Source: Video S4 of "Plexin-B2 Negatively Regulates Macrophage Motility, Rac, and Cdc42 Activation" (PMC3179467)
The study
The authors ask what the cell-surface receptor Plexin-B2 does in mouse immune cells. Mice lacking it do not survive after birth, so wild-type or Plxnb2-/- fetal liver cells are used to rebuild the blood system of irradiated mice, and macrophages are grown from their bone marrow in L929 medium. Cytokine release, phagocytosis, motility, migration and Rho-family GTPases are tested.

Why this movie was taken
It is one of a set of four live-cell movies covering wild-type and Plxnb2-/- macrophages, each with sham treatment or M-CSF (macrophage colony stimulating factor). This one is Plxnb2-/- with 50 ng/ml M-CSF; the printed sample name is 'KOwithCSF' (the caption also says 'following sham treatment', apparently carried over from another legend). Cells were plated sparsely on a glass-bottom dish in complete DMEM and rested overnight. Single panel, phase contrast, 20x objective, no fluorescent marker; grey levels are optical contrast only. One frame every 5 min, 31 frames, 2.5 h by the printed clock. A 10 µm scale bar is printed at lower left.

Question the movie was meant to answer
How do macrophages lacking Plexin-B2 move, and how fast, over 2.5 h with M-CSF?

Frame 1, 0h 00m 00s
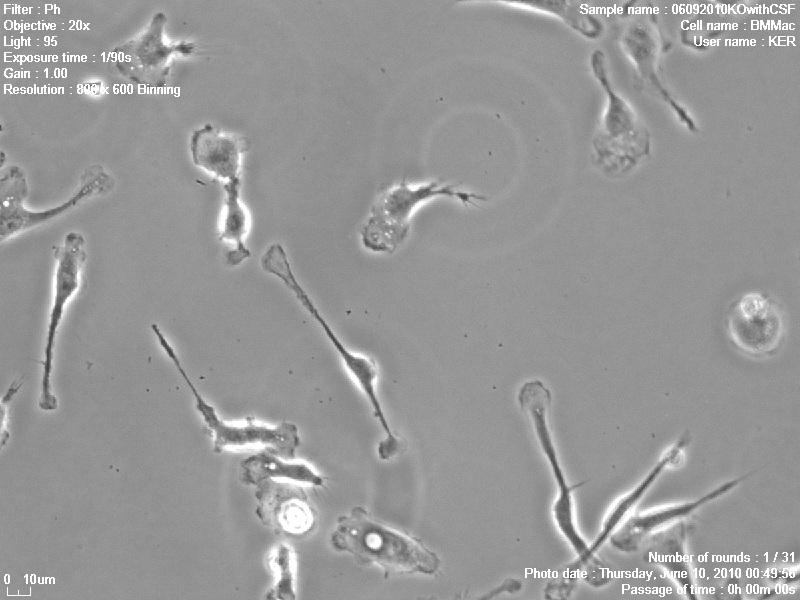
These are mouse bone-marrow macrophages lacking Plexin-B2, a semaphorin receptor, given M-CSF and plated sparsely enough to crawl mostly as individuals. In macrophages generally, M-CSF binds its receptor tyrosine kinase, CSF1R, and signals through PI3K to Rac and Cdc42, driving actin polymerisation into ruffles and lamellipodia, while RhoA and myosin II contract the body and pull in the tail. B-type plexins feed into the same circuitry: their cytoplasmic domain has GAP activity toward R-Ras, M-Ras and Rap, and they activate RhoA through the exchange factors PDZ-RhoGEF and LARG (PMC4138210). The experiment asks how the machinery runs without that input; the comparison needs the companion movies.

The population is already polarised but varied. Many cells are drawn into spindles, with a thick body holding the nucleus and a long, thin process; several processes end in a flat fan, probably a lamellipodium, and the longest cell has a spread pad at both ends, so its front is ambiguous. Fine spikes on tapered ends could be retraction fibres or filopodia. Other cells are broad with ruffled margins; one in the cluster holds a large refractile vacuole, perhaps a macropinosome or phagosome, and another bears a phase-bright rounded body, perhaps a loosely attached cell. A round cell lies isolated, with little polarity and a small refractile sphere at its margin. One still cannot show direction or speed, and the time since M-CSF addition is not stated.

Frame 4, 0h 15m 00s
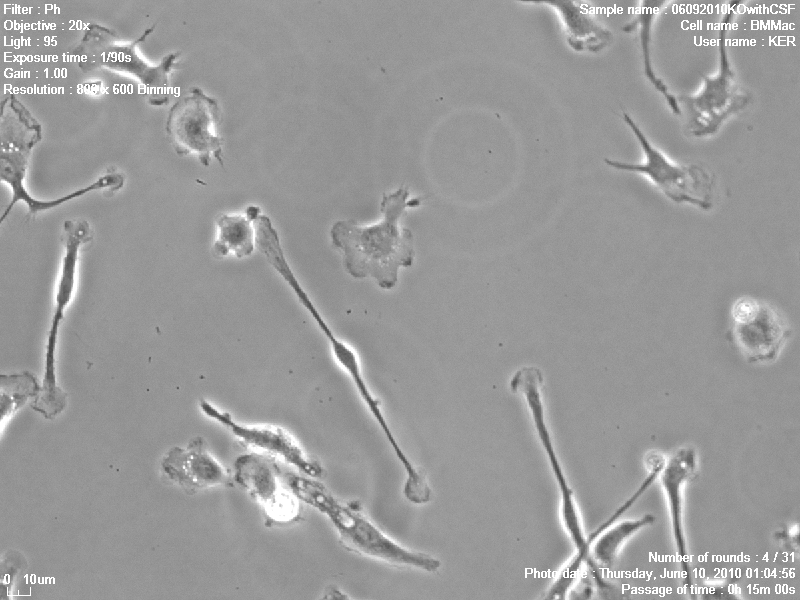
Macrophages without Plexin-B2 are protruding, detaching and crawling, so this motility machinery works without the receptor. Near the top right, a fan-fronted cell travels roughly 30 µm in 15 min (about 2 µm/min), leaving two tapered rear processes. Tail release appears as a separate step: the spindle cell above the cluster keeps its tail tip anchored for 5 min, then draws it in at about 4 µm/min, probably as adhesions yield to myosin contraction. Bright vesicles, possibly macropinosomes, gather behind its front.

The longest cell advances both pads while its body barely follows, stretching from about 105 to 140 µm. Its competing fronts probably pull against each other, so protrusion yields little translocation. The central cell instead shortens its branched tail and spreads a lobed lamella.

The linked upper-left pair separates by 5 min; whether they were touching neighbours or recent daughters is unclear. The lower one rounds against the longest cell, then begins respreading. The isolated round cell ruffles but stays put.

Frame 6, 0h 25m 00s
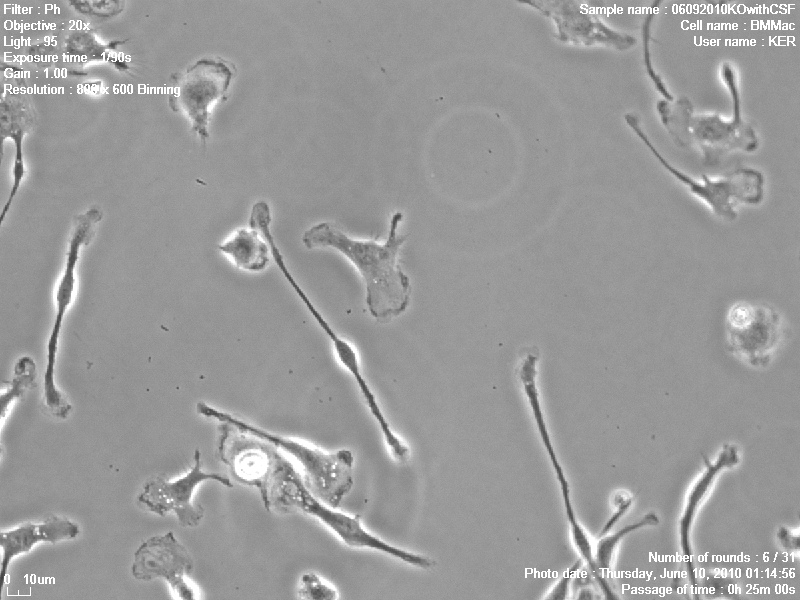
The macrophages repeatedly alternate protrusion with rear release, and several are resolving which end leads. In the longest cell, the lower pad advances no further: it condenses by 20 min, then retracts about 20 µm in 5 min. Its body barely moves, so the lost pad has not yet become net travel; its adhesions probably failed under tension after Rac-driven spreading faded.

The spindle above the cluster recovers after its tail retraction: it spreads a ruffled lamella and shifts cytoplasm and vesicles forward, while its tail tip is anchored again. Near the top right, the fan-fronted cell keeps advancing at about 2 µm/min after absorbing one of its two tails. Its upper neighbour releases a long tail between 20 and 25 min.

The central cell splits its lamella into two diverging lobes, so branching fronts appear to arise within one leading edge. A rounded upper-left cell instead polarises, with a fan opposite a tapering rear. The isolated round cell still only ruffles, showing that activity alone does not establish direction.

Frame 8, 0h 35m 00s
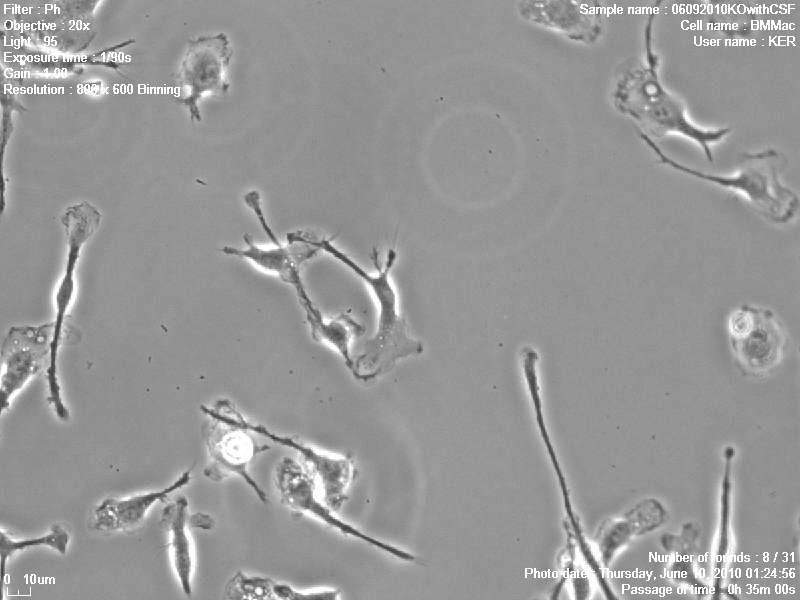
The macrophages are settling competing fronts: one protrusion wins and the loser becomes a tail. In the central cell, the left lobe thins into a process while the lower lobe advances about 25 µm in 10 min as a broad lamella, probably because Rac-driven actin assembly persists there as tension rises elsewhere. The left-hand spindle likewise spreads its upper pad into a fan as its lower pad tapers.

The longest cell keeps withdrawing its lower arm, shortening from about 125 to 90 µm. Its body now shifts back roughly 10 µm and ruffles along its sides, so retraction is starting to yield movement and new protrusion.

Near the top right, the fan-fronted cell touches its upper neighbour at 30 min; by 35 min the bodies have separated, the neighbour's opposite lobe leading. At lower left, a lamella meets another cell, then collapses. Both suggest contact repulsion without Plexin-B2, but chance reorientation is possible; the neighbour's leading lobe predated contact. Against a general rule, the once-rounded upper-left cell spreads a fan straight across the longest cell's arm without recoiling.

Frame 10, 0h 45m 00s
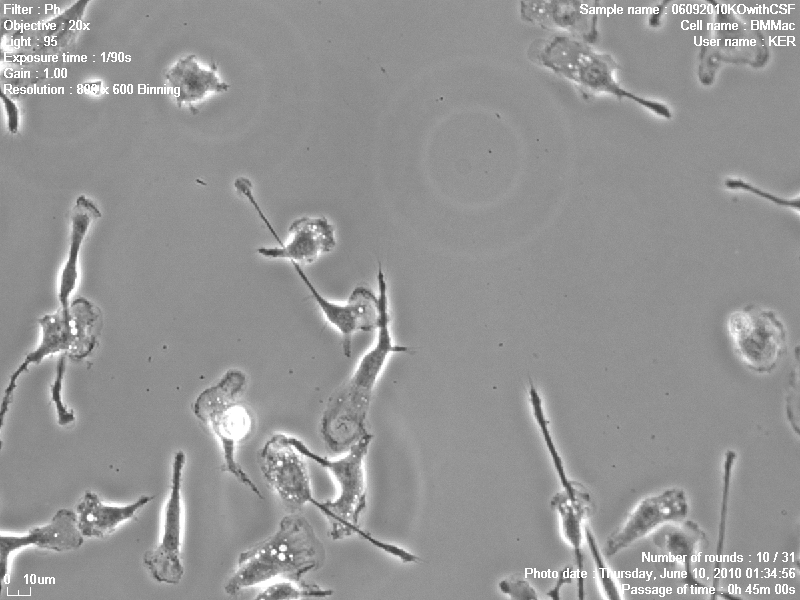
The macrophages convert established fronts into persistent travel, or abandon them. The central cell absorbs its losing left branch and advances its lower lamella at a steady 3 µm/min or so, leaving a former corner behind as a thin side process; the curled fold on its front may be a dorsal ruffle. The longest cell instead opens a third front sideways, while its upper pad stays anchored as its arm thins. Below, a small spindle reverses polarity within 5 min: its leading lobe narrows to a tail while the old rear spreads into a fan, probably as Rac activity and contractility exchange ends.

Near the top right, the two cells that touched keep separating, the upper one advancing about 4 µm/min and the other leaving the field. Yet the lower-left macrophage crawls across the left-hand spindle without recoiling, so contact repulsion is not general here.

One cluster cell reels in its tail at about 4 µm/min and spreads lengthwise. The upper-left cell loses its fan, contracting into a spiky shape; the isolated round cell still only ruffles.

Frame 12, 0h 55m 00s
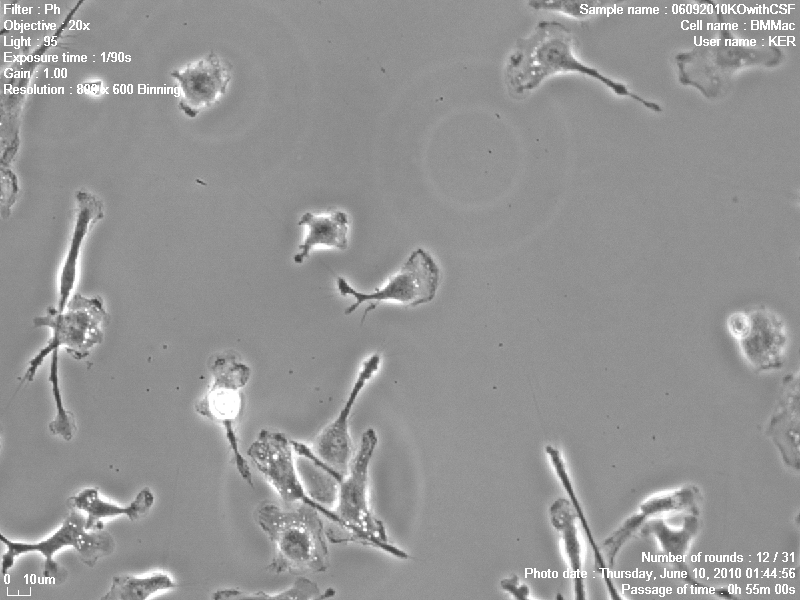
The longest macrophage finally resolves its tug-of-war: the third, sideways front wins. By 50 min its fan has surged about 20 µm while the old upper pad stays anchored; by 55 min that pad has let go and its tip has recoiled about 60 µm (at least 12 µm/min). The body has moved nearly 30 µm, so release of the old attachment lets protrusion become travel. Adhesions probably failed under stretch and myosin tension, with elastic recoil helping.

The central cell draws its tail in fastest in the first 5 min (about 6 µm/min), absorbs its side process and pushes its lamella past a cluster cell's process without recoiling, more evidence that contact repulsion is not general. A lower-left spindle likewise gathers a long tail into its fan within 5 min.

Near the top right, the upper cell turns its lamella while its tail tip stays almost fixed, stretching the rear and slowing its advance. The isolated round cell still goes nowhere.

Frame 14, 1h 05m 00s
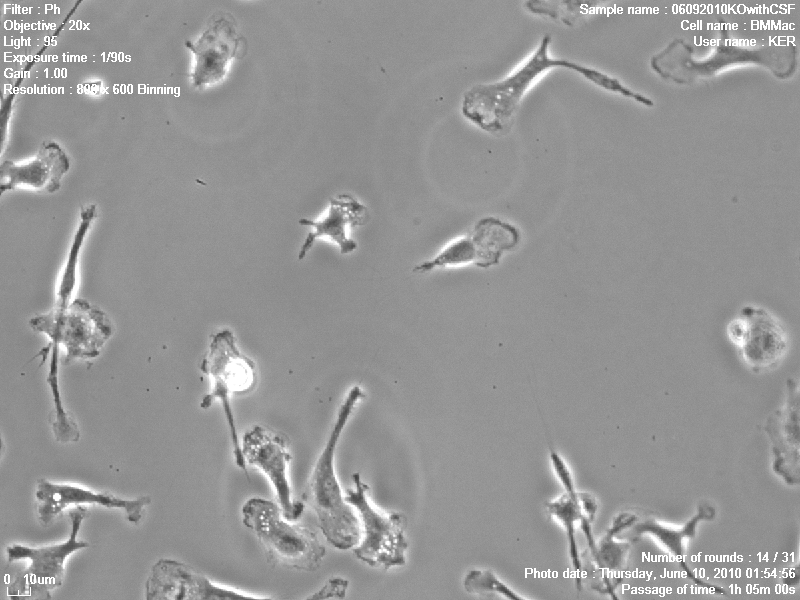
Macrophages are now coupling front advance to rear release, so protrusion becomes efficient travel. The longest cell, freed of its rival pad, gathers its branched remnants into one tail by 1:00 and moves as a unit: front and rear each advance roughly 35 µm in 10 min. Without the tug-of-war, myosin contraction probably pulls the body toward a single Rac-driven lamella.

In the cluster, cells disentangle. The left member's long tail lets go and recoils about 35 µm in 5 min, going wavy before shortening further; that slackness suggests lost anchorage and stored tension. The central cell's tail tip swells into a bulb as it retracts, then re-elongates behind an advancing lamella.

The uppermost cell near the top right shows the opposite: its front advances about 2 µm/min while the tail tip hardly moves, and a former upper edge becomes a second rear anchor.

A ruffling round cell at upper left elongates and begins to shift, mostly after 1:00. The isolated round cell, with the refractile sphere at its edge, stays put, and the left-hand spindle remains stretched with little net travel.

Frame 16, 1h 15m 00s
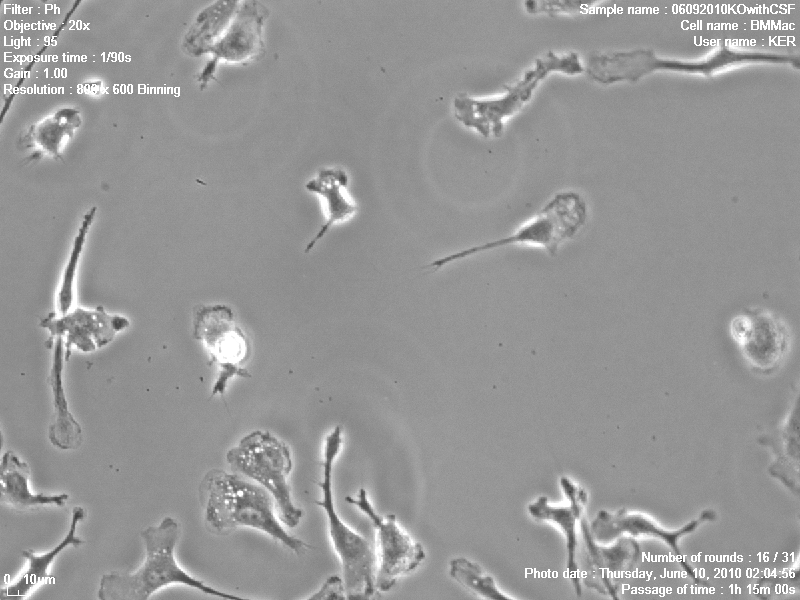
Rear release again gates travel. The macrophage above the cluster, which carries a phase-bright rounded body on its surface (probably a loosely attached cell), pulls its long tail off the substrate beside a neighbour: the tip recoils about 25 µm by 1:10, leaving a forked stump with fine retraction fibres. The pair then shifts somewhat faster, behind a broadening lamella, as expected if the tail had been holding the carrier back against myosin tension.

The mid-field fan-fronted cell, the former longest cell, shows the reverse. Its front keeps about 3 µm/min, but its tail tip has nearly stopped since 1:05 and the tail stretches, so the efficient front-rear coupling seen earlier was temporary.

Near the top right, the uppermost cell finally releases its long tail and absorbs it by 1:15. Its front barely advances and its rear becomes crinkled, suggesting slack cortex. A neighbour's lamella, advancing at 3 µm/min, now reaches that rear; any repulsion remains to be seen.

In the cluster, one cell spreads a lamella along its neighbour without recoiling. The left-hand spindle's body stays put, but its upper pad has thinned to a spike while its lower end spreads a fan, so its polarity is switching. The isolated round cell does not move.

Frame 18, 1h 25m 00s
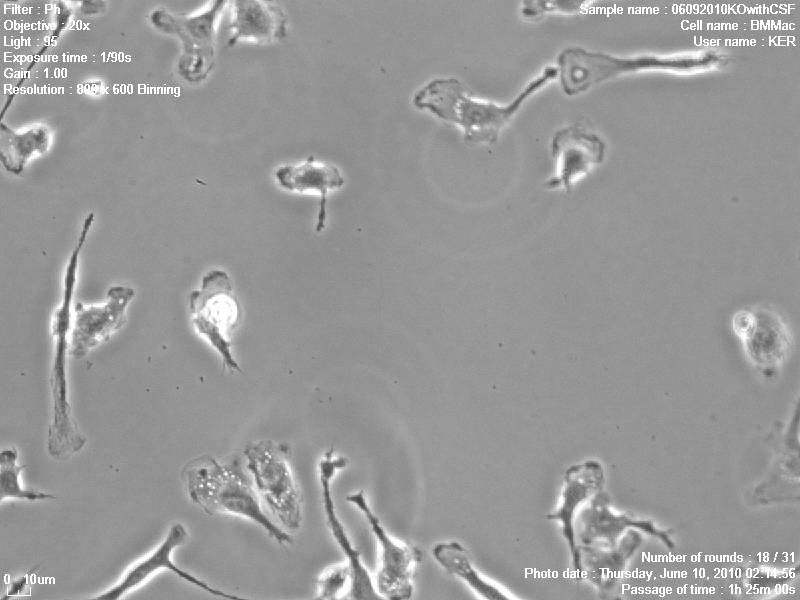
Rear release restores the mid-field fan-fronted macrophage to a compact shape. By 1:20 its lamella has surged about 20 µm and the body has moved up, while the tail tip stays anchored; by 1:25 the tip has recoiled roughly 60 µm (at least 12 µm/min). The front then slows and broadens into a crescent, so release chiefly lets the rear catch up. Adhesions probably failed under stretch and myosin tension.

Near the top right, the contact produces no recoil. The neighbour's lamella keeps creeping forward behind the uppermost cell, whose crinkled rear draws out into a tail as its front resumes advancing at about 2 µm/min. Following behind a rear may matter less than meeting a front.

The macrophage straddling the left-hand spindle pulls its last knob across and spreads a new lamella, while the spindle broadens its lower fan, its body not yet clearly following. The macrophage carrying the rounded body resolves its forked stump into one tail and advances; the isolated round cell stays put.

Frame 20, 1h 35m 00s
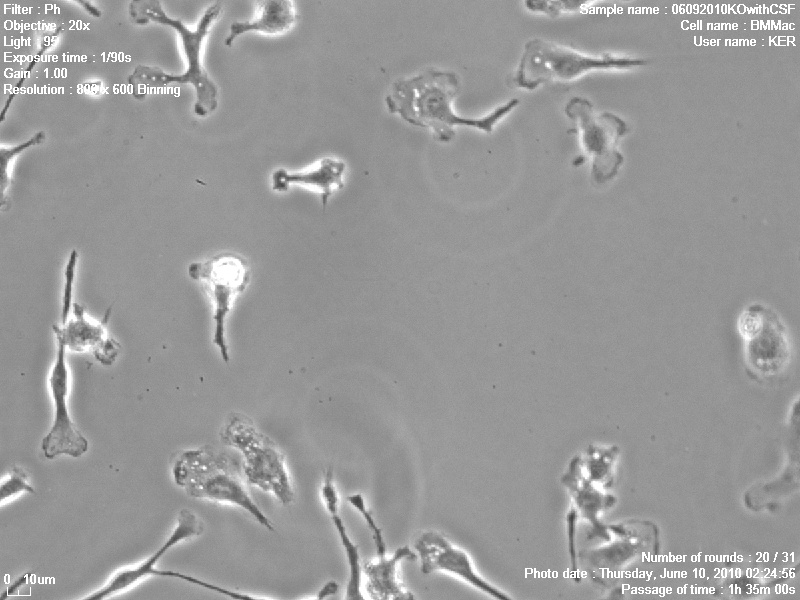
Rear release now drives several macrophages, while others break a single front into competing ones. The left-hand spindle begins to commit: its upper tip withdraws about 17 µm and its thick body, probably carrying the nucleus, slides toward the lower end, now a broad two-lobed fan. That completes the turn away from the upper pad that led at 0:35. The macrophage touching it loses its new lamella, leaving a thin spike, and ruffles elsewhere.

Near the top right, the uppermost cell's tail tip retracts mostly by 1:30; the follower advances about 2 µm/min into the vacated space, then pulls in its own tail mainly after 1:30. It still shows no repulsion.

The mid-field cell, now just below the follower, breaks its crescent into lobes and by 1:35 also spreads one on the opposite side, so persistence is lost soon after tail release. At upper left, a broad lamella splits into diverging arms by 1:35, probably as actin assembly persists only locally. The macrophage carrying the rounded body catches up with its slowing front while its tail remains anchored.

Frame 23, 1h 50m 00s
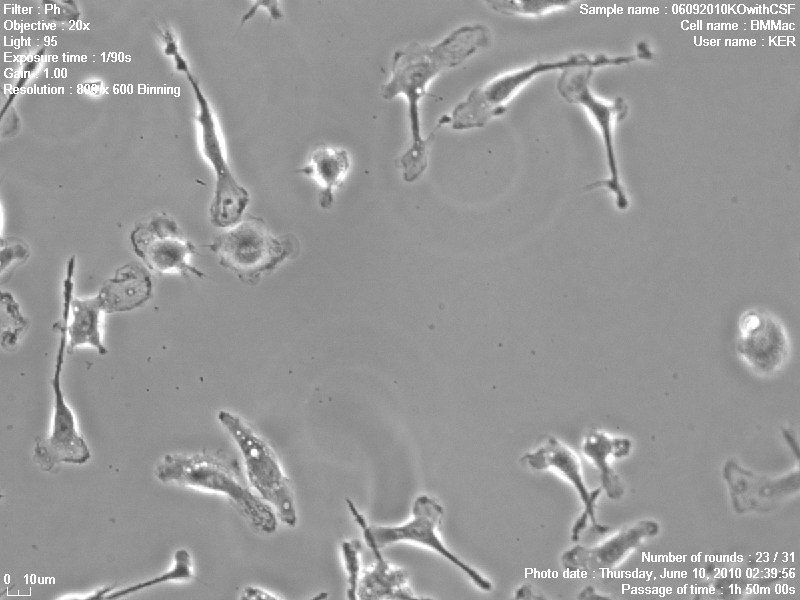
The rounded body riding on the tailed macrophage shows itself to be a separate living cell. By 1:40 it sits beside the tailed, ruffling carrier with a dark centre; it flattens, losing its strong phase halo, and spreads a lamella on most sides by 1:45, probably through integrin adhesion and Rac-driven actin assembly. The carrier pulls in its tail by 1:50. Late cytokinesis could also leave two respreading cells, but no furrow is visible and the two had travelled together since the start.

At upper left, the branched cell settles its competition by 1:40: one arm leads at about 3.5 µm/min and reaches the newly spread cell, while the rest becomes a tail. The left-hand spindle's body slides about 20 µm to its fan with the tail tip anchored, supporting the reversal.

Near the top right, the follower's front advances about 2 µm/min and its rear stays fixed, so it stretches. The former mid-field leader, just below, has become a bipolar cell: its upper lobe reaches over the follower's tail while its new lower front collapses to a knob by 1:50, the loser of another tug-of-war. A smaller cell nearby contracts into a compact, spiky shape.

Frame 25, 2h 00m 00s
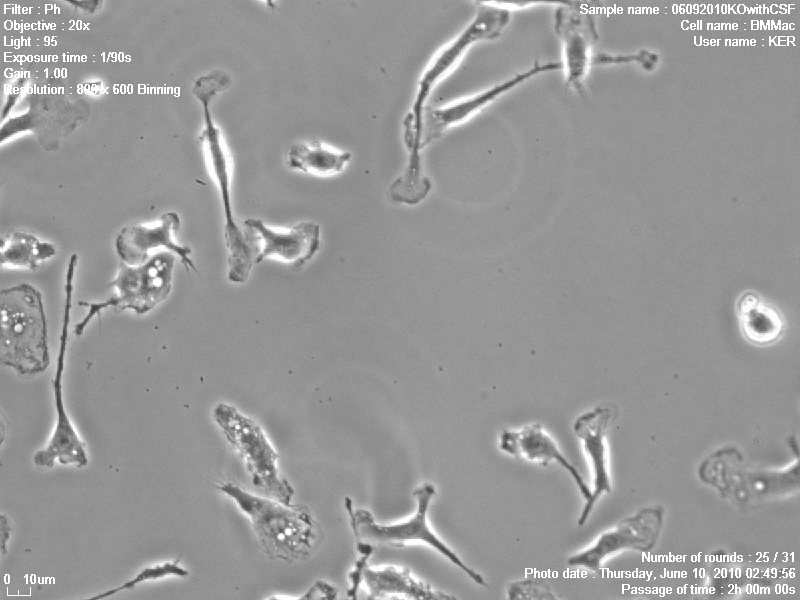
Vesicle swelling now accompanies travel in the macrophage touching the left-hand spindle. By 1:55 its body slides into the lamella ahead, and by 2:00 it has moved about 25–30 µm, leaving a branched tail. Small vesicles give way to several phase-bright vacuoles up to about 4 µm across, probably macropinosomes fusing or swelling after M-CSF-driven ruffling; without a fluid tracer, phagosomes remain possible.

The upper-left leader's tail recoils about 33 µm by 1:55 as its front surges about 20 µm past the newly spread cell. The front then slows while the former tail end spreads a fan, renewing the tug-of-war. The newly spread cell polarises away, consistent with contact repulsion, though that side was already protruding.

Near the top right, the former mid-field leader ends its tug-of-war: it releases a 40 µm lower process by 1:55 and its body crosses the follower's tail by 2:00. The follower's own front meets the uppermost cell's stalk without recoiling. The isolated round cell retracts its margins and becomes phase-bright from 1:55, through contraction, detachment or possibly early mitosis; the refractile sphere stays attached outside it.

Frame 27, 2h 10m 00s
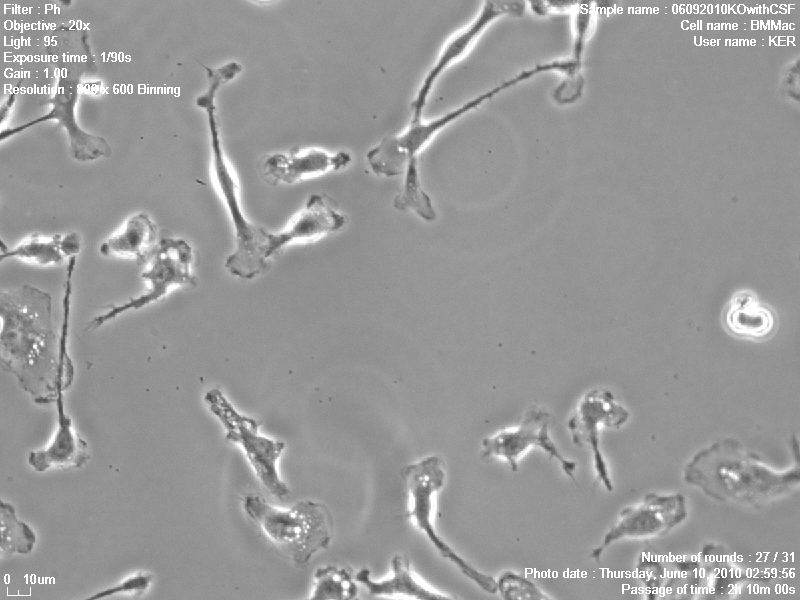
Macrophages are again choosing one front over another. In the bottom-centre three-armed cell, one arm spreads a fan by 2:05 and the opposite arm is absorbed by 2:10, leaving a single lamella and one tail. At upper left, the renewed tug-of-war eases: the lower fan broadens, the body slides toward it and the upper pad thins to knobs.

Near the top right, the follower's front crosses its neighbour's stalk, advancing about 2 µm/min without recoil. Its tail tip holds until 2:05, then snaps back about 30 µm, probably as adhesions fail under tension. The cell that had crossed that tail now reverses: its thinned rear pushes a small fan back under it by 2:10. A broad left-edge cell likewise spreads across the left-hand spindle's fixed tail.

The vacuolated cell's large vacuoles dwindle, consistent with macropinosomes shrinking or fusing with lysosomes, though focus could contribute. Its neighbour pulls in its forked tail and rounds beside it.

The isolated round cell, smoothly spherical at 2:05, elongates by 2:10 with a slight waist, and its dark interior draws out along the same axis. That is expected of anaphase elongation or early furrowing, making mitosis likely, though chromosomes cannot be resolved.

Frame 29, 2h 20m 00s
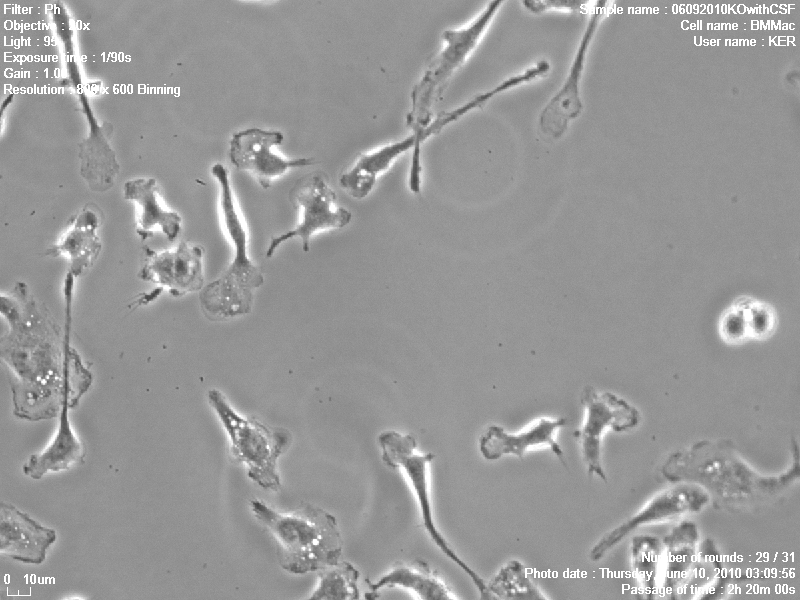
The isolated round cell divides, so its rounding from 1:55 was mitotic. Its elongated interior at 2:10 has become two rounded daughters with a dark centre each by 2:15; at 2:20 they still touch and have not respread, and the refractile sphere is lodged in the cleft between them. Macrophages can therefore enter cytokinesis without Plexin-B2; M-CSF is a known macrophage mitogen, though its role here is untested. An actomyosin ring probably drives the furrow.

At upper left, the tug-of-war ends: the old upper pad withdraws about 25 µm by 2:15 and more slowly thereafter, as the lower fan advances about 2 µm/min.

Near the top right, the crossed neighbour's front narrows to a knob, then a retracting spike, while the follower's front stalls after 2:15. At lower right, two cells touch at 2:15 and separate with lamellae facing away by 2:20. Both fit delayed contact repulsion, but spontaneous polarity switching remains possible.

